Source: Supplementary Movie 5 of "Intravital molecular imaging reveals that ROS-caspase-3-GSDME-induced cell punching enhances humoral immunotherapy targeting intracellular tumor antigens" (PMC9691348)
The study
The authors immunise mice against a fluorescent protein (tfRFP) carried inside B16 mouse melanoma cells, inject such cells via the spleen so that they reach the liver, and use intravital imaging to study what happens to them there.

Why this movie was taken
It follows two sensors in tumour cells in the exposed liver of a living, anaesthetised, non-immunised mouse (Non-IM), without inhibitor. A 1:1 mix of two B16 lines was injected via the spleen. Top: fluorescence; host Rosa-mTom cells blue, tfRFP-C3-B16 magenta, MLS-HyPer7-B16 green; coloured outlines are contours of tumour cells. Middle: HyPer7 ratio (F488/F405), a mitochondria-localised reactive oxygen species (ROS) probe; higher means more ROS. Bottom: C3 ratio (FRET/CFP), a caspase-3 probe; lower means more caspase-3 activity. Left half: labels. Air 20×/0.75 objective; methods give z-steps of 3 µm, every 30 or 60 s (which one is not stated for this movie). Clock is h:min:s; last frame 01:11:00, first frame shows no time. Scale bar 20 µm.

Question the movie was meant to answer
Do the ROS and caspase-3 signals in tumour cells in the liver change over time, and if so when and in which cells?

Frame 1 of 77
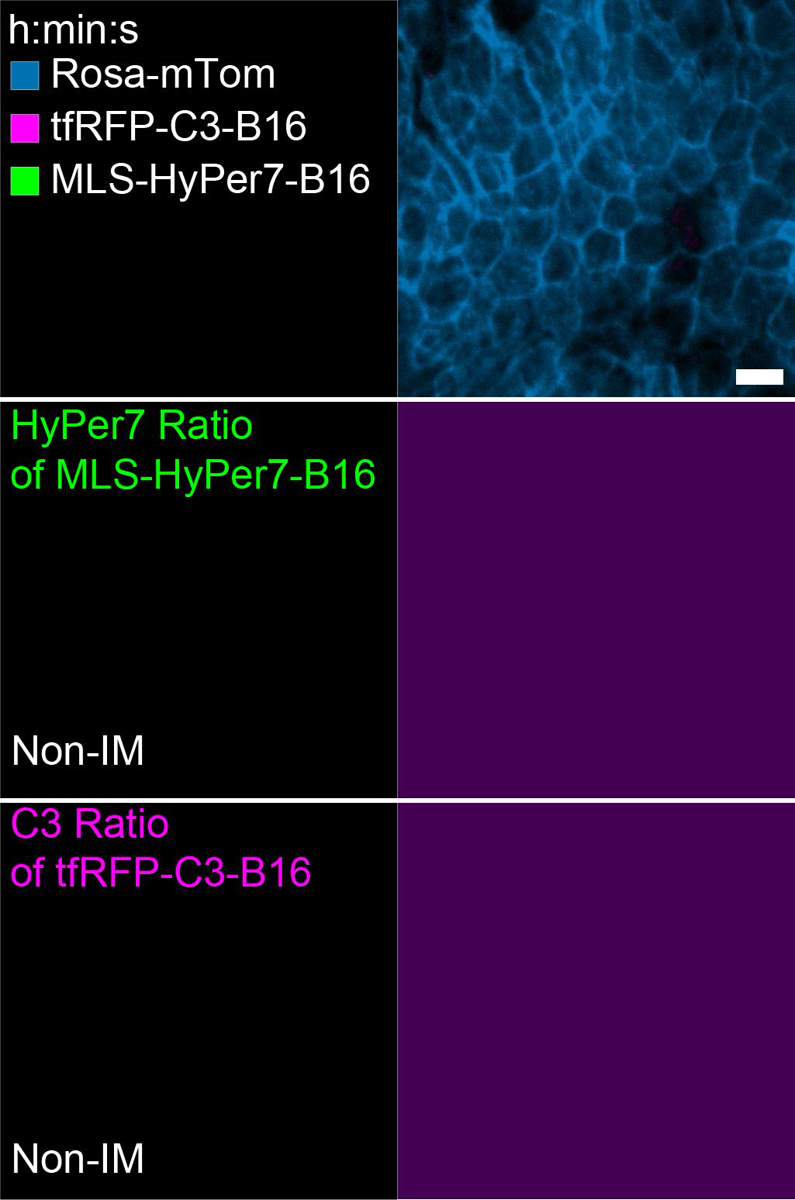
The liver of a living mouse is the host tissue here. Rosa-mTom marks host cell membranes, and closely packed polygonal cells about 15-20 µm across are outlined, a size and packing that fit hepatocytes. The long strands between them are probably sinusoid walls or capsule near the liver surface. Blood from the spleen drains through the portal vein into the sinusoids, so injected B16 cells reach the liver directly. In other work, solid-tumour cells wider than the sinusoids become trapped there mechanically (PMC2364062), where they meet flow, Kupffer cells and recruited leukocytes.

Two sensors divide the question between two B16 lines. HyPer7 in the mitochondrial matrix reports oxidation, mainly by hydrogen peroxide, as a rising ratio; the C3 probe loses FRET when caspase-3 cuts its linker, so its ratio falls. Because each cell carries only one sensor, the order of ROS and caspase-3 signals cannot be read within one cell. This mouse is not immunised, so it shows the response without prior immunity to tfRFP.

At this point the tissue looks intact, and no tumour cell is outlined or gives a ratio. This is probably the liver just before injection, because a companion movie of the same experiment, with the antioxidant NAC, also opens on unclocked frames without tumour cells. Faint signal in the tfRFP channel sits in dark gaps lacking host membrane; host autofluorescence or blood would then explain it better than B16 cells out of focus.

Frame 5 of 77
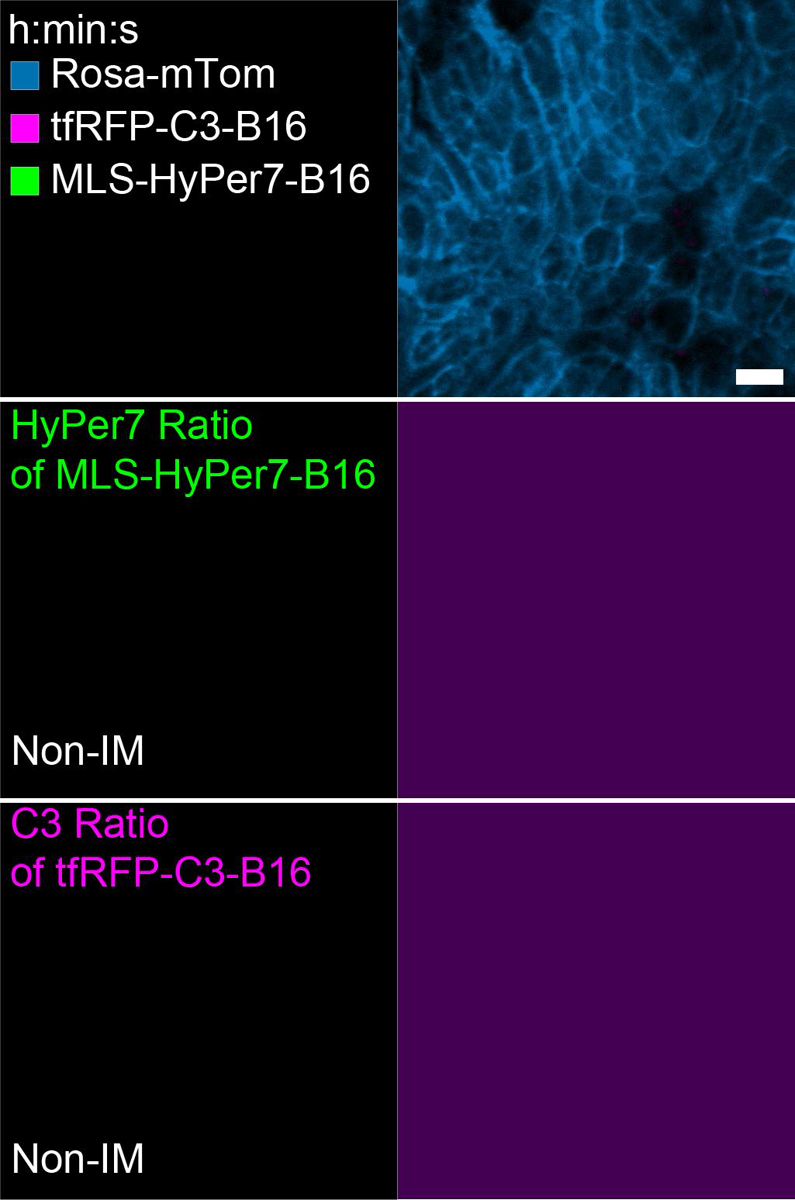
The liver is at rest over this interval: no tumour cell arrives, and the host cells do not visibly swell, part or move. Neighbouring frames match closely and shift by only a fraction of a micrometre, while some Rosa-mTom outlines blur or sharpen gradually. A slow drift in position or focus, from breathing or settling of the exposed organ, is enough to explain this. A depth scan in 3 µm steps would probably change the outlines more, so these look like repeated views of one plane, and they give the uninjured state of the tissue against which later changes can be judged.

The faint signal in the tfRFP channel stays in the same membrane-poor gaps, so nothing is seen migrating or being carried by blood. Its constancy fits background fluorescence of the tissue or vessel contents, showing only where host membrane signal is low. No tumour cell is outlined, so neither mitochondrial ROS nor caspase-3 activity can be judged yet.

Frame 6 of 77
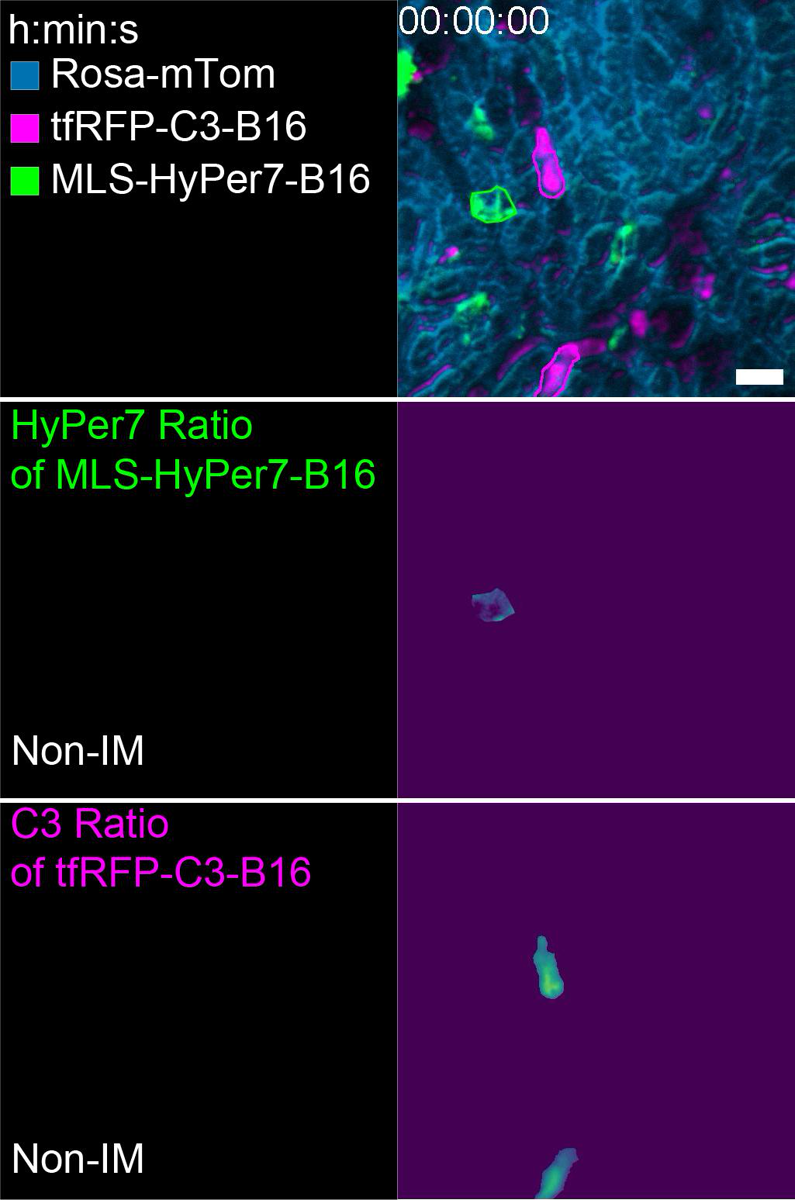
B16 cells are now lodged in the liver, and the clock starts at zero, so this is the baseline for both sensors. The same membrane-poor gap persists, so the field is the one seen before. If the unclocked frames were taken before injection, the cells reached this field in between, but that step has no known duration and the arrival itself is not seen. From here, 72 frames spanning 71 min imply one per minute.

One outlined tfRFP-C3 cell is about 30 µm long, roughly 12 µm wide and tapered at one end, and another is also elongated, as expected if sinusoids squeeze them. Their C3 ratio is intermediate to fairly high, suggesting largely uncut probe and little caspase-3 activity. The lower ratio at the narrow ends is probably background mixing into thin regions, since cytosolic caspase-3 should diffuse.

The outlined MLS-HyPer7 cell has patchy signal, fitting a mitochondrial probe, and a low ratio, so matrix ROS starts low. Fine tfRFP streaks lie mostly beside host membranes and not on them, which argues against Rosa-mTom spillover. The tissue may have moved during injection, or fluorescent fluid may briefly fill sinusoids.

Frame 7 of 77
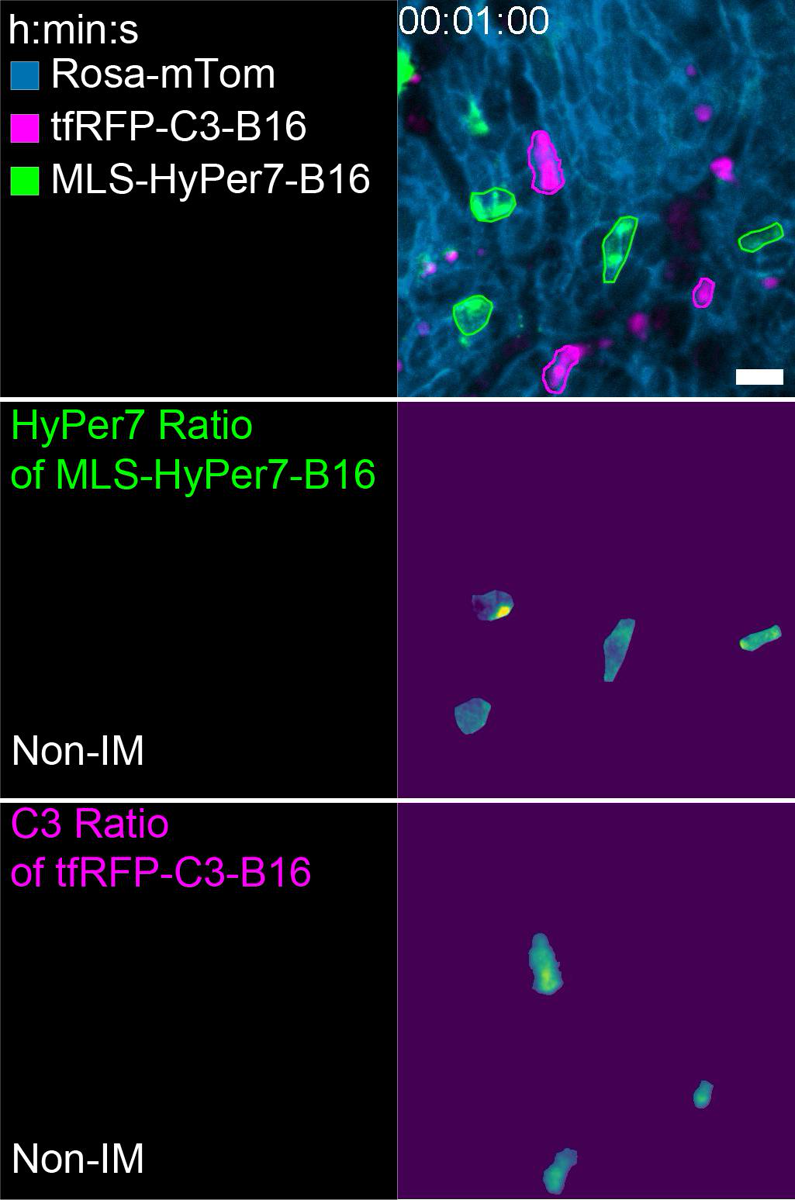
The B16 cells stay lodged, and the baseline now covers more of them. Four MLS-HyPer7 cells and three tfRFP-C3 cells are outlined, but the middle and lower-left HyPer7 cells were already present as partial, unoutlined signal. Host membrane patterns also change across the field, so a shift in focal plane probably brings more of these cells into view; new arrivals within the minute are not needed to explain them.

The tfRFP-C3 cells keep intermediate to fairly high ratios, so no caspase-3 activation is evident. The smallest is about 8 by 12 µm, either a cut through a larger cell or a fragment.

Most HyPer7 cells read low to intermediate. The first cell gains a high ratio in one edge patch only; local mitochondrial oxidation is possible, but motion between the two excitations could produce it too. The dim right-hand cell's high ends are similarly uncertain.

The streaks beside host membranes have vanished within the minute, so whatever caused them was brief, as tissue movement or a passing bolus of fluorescent fluid would be.

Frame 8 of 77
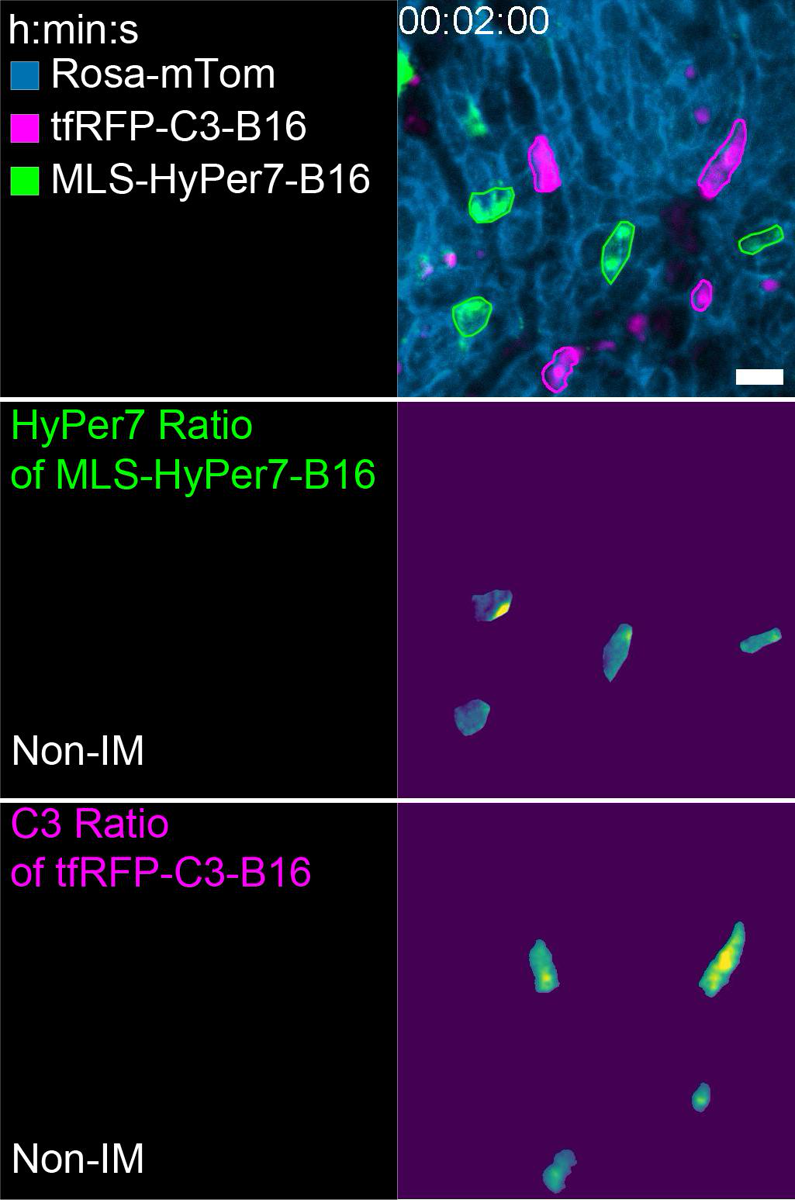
A tfRFP-C3 cell about 35 µm long and 9 µm wide now lies among the host cells, beside the membrane-poor gap, where a minute earlier only a compact body about 9 µm across was visible. The other outlined cells keep their places, so a general focal shift explains this only in part, although host outlines are still settling across the field. The cell was probably carried in by blood, or slid further along a sinusoid that squeezes it into this shape. Movement into focus remains possible, and the transit itself is not seen.

This cell has the highest C3 ratio in the field, so its probe looks largely uncut. The other C3 cells stay intermediate, with no clear caspase-3 activation.

Mitochondrial ROS shows no cell-wide rise. The first HyPer7 cell keeps its high edge patch, but small high patches in the middle and right-hand cells now lie toward the same side, which favours displacement between excitations over local oxidation.

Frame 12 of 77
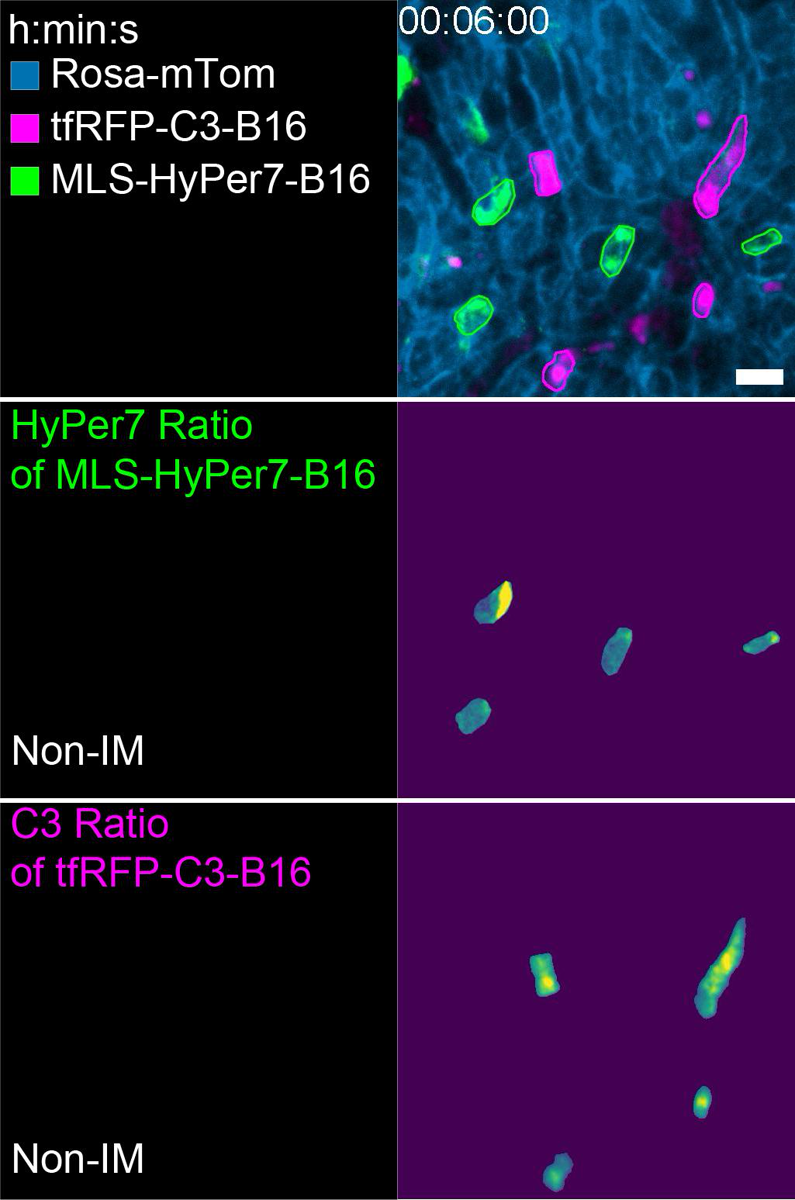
The largest tfRFP-C3 cell is pushing its end nearest the membrane-poor gap forward, perhaps along a sinusoid. Between 2 and 6 min it lengthens stepwise from about 35 to 45 µm; a bright, rounded front grows while the opposite end stays roughly in place. Blood pressure or the cell's own pressure-driven protrusion could do this, and some of the apparent growth may be cell moving into focus. The front has a lower C3 ratio than the middle although it is thick and bright, so background in thin ends does not fully explain low ends. The middle loses a little of its high ratio, but the ratio in the compact and smallest C3 cells rises, so caspase-3 activation is not evident. The bottom C3 cell shortens from about 20 to 18 µm, and a separate short tfRFP strand lies between it and an unoutlined tfRFP body, possibly a piece stretched or pinched off along the vessel.

Mitochondrial ROS starts to rise. The first HyPer7 cell reshapes, its high-ratio patch widens to about a quarter of it, and the rest of the cell reads higher too, which displacement at one edge would not give. The lower-left cell also edges up, while the middle and right-hand cells hardly change.

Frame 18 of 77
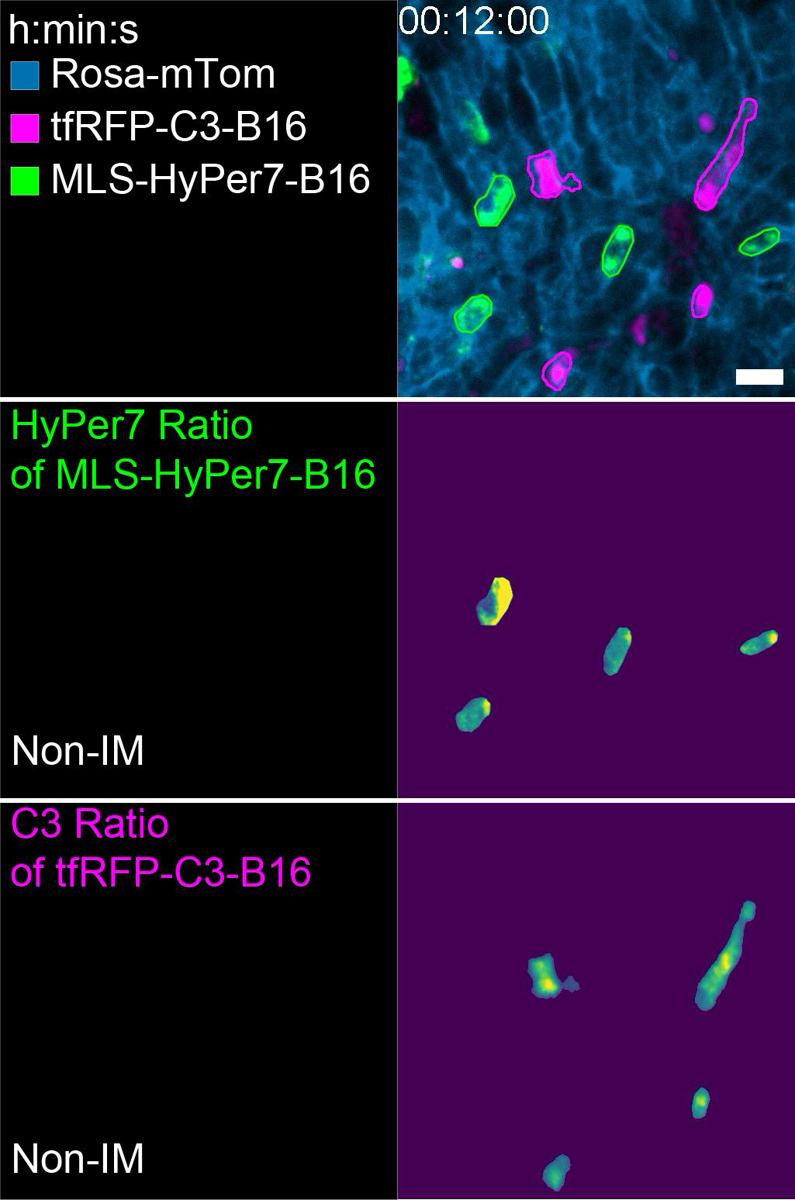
The B16 cells stay lodged while their shapes keep changing. The largest tfRFP-C3 cell now extends the end away from the membrane-poor gap by about 7 µm, as a narrow neck with a small knob, while its gap-side end draws back by 2-3 µm. That corrects my picture of a front advancing toward the gap: the cell is probably being moulded within a sinusoid, by blood pressure or its own contraction. The knob's lower C3 ratio may be background in a thin region; the high middle persists though slightly reduced, and the other C3 cell bodies show no sustained fall. The compact cell's low-ratio side lobe appears only at 12 min, so a bleb, attached fragment or outline error are all possible. The tfRFP strand beside the bottom cell has almost faded.

Mitochondrial ROS is now probably rising in all four MLS-HyPer7 cells. The ratio climbs across most of the first cell, with the high-ratio zone about a third of it, and the bodies of the middle, right-hand and lower-left cells each read about a quarter higher than at 6 min. The small high patches at their edges lie toward the same side and may still be displacement between excitations, but that cannot raise whole cell bodies together. Light exposure during imaging could contribute to a rise shared by every cell.

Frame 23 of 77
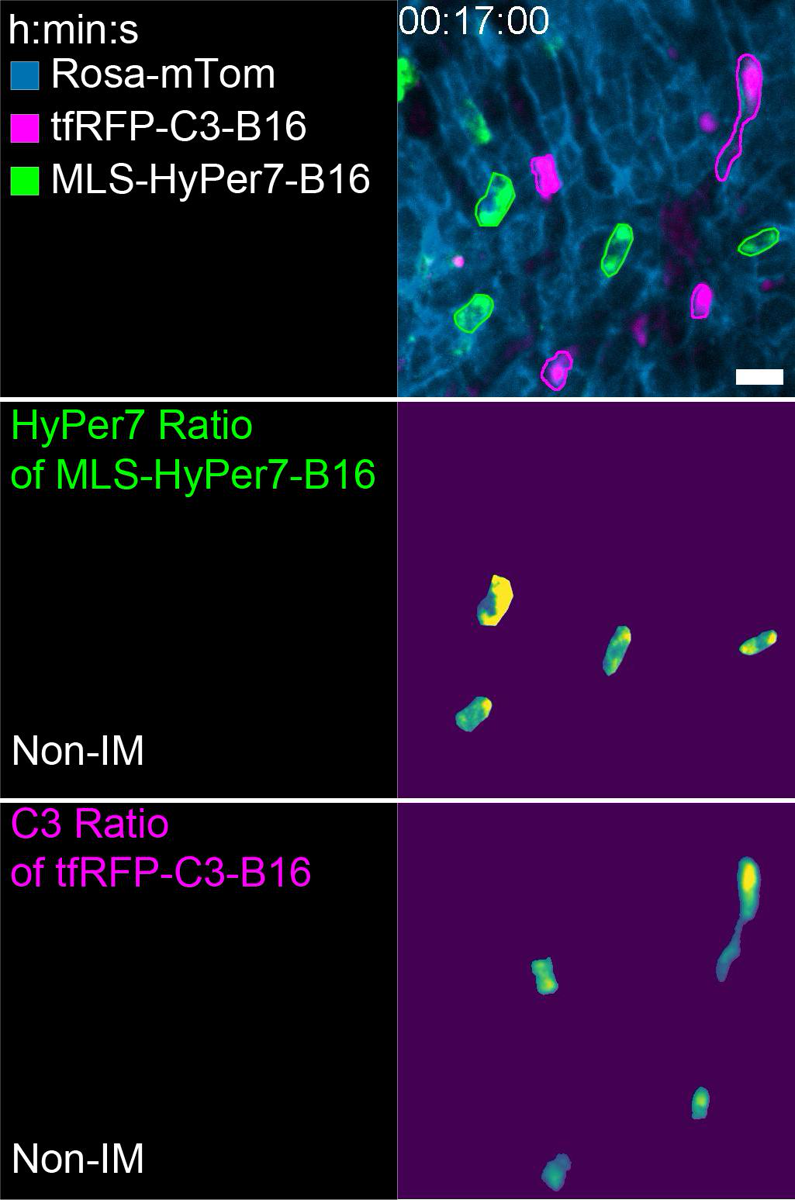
The largest tfRFP-C3 cell is squeezing through a narrow stretch of what is probably a sinusoid. Its small knob beyond the neck was the leading end: between 14 and 16 min it swells and advances, while the gap-side body empties and draws up into a thin tail. The front gains about 19 µm and the rear 14 µm over the interval, then both nearly stop, like a cell passing a constriction under blood pressure or its own contraction. This corrects my view of the cell as merely being moulded in place.

Its high C3 ratio moves with the bulk, and the knob that read low now reads highest. That supports thin-region dilution over local caspase-3 activity. The bottom cell's ratio is slightly lower, too little to call activation. The compact cell's lobe vanished within a minute.

Mitochondrial ROS keeps climbing in all four HyPer7 cells. The high zone fills about half of the first cell, the middle and right-hand cells rise by about a quarter, and the lower-left cell rises more slowly. High patches now appear at opposite ends of the right-hand cell, which a one-way displacement explains less well.

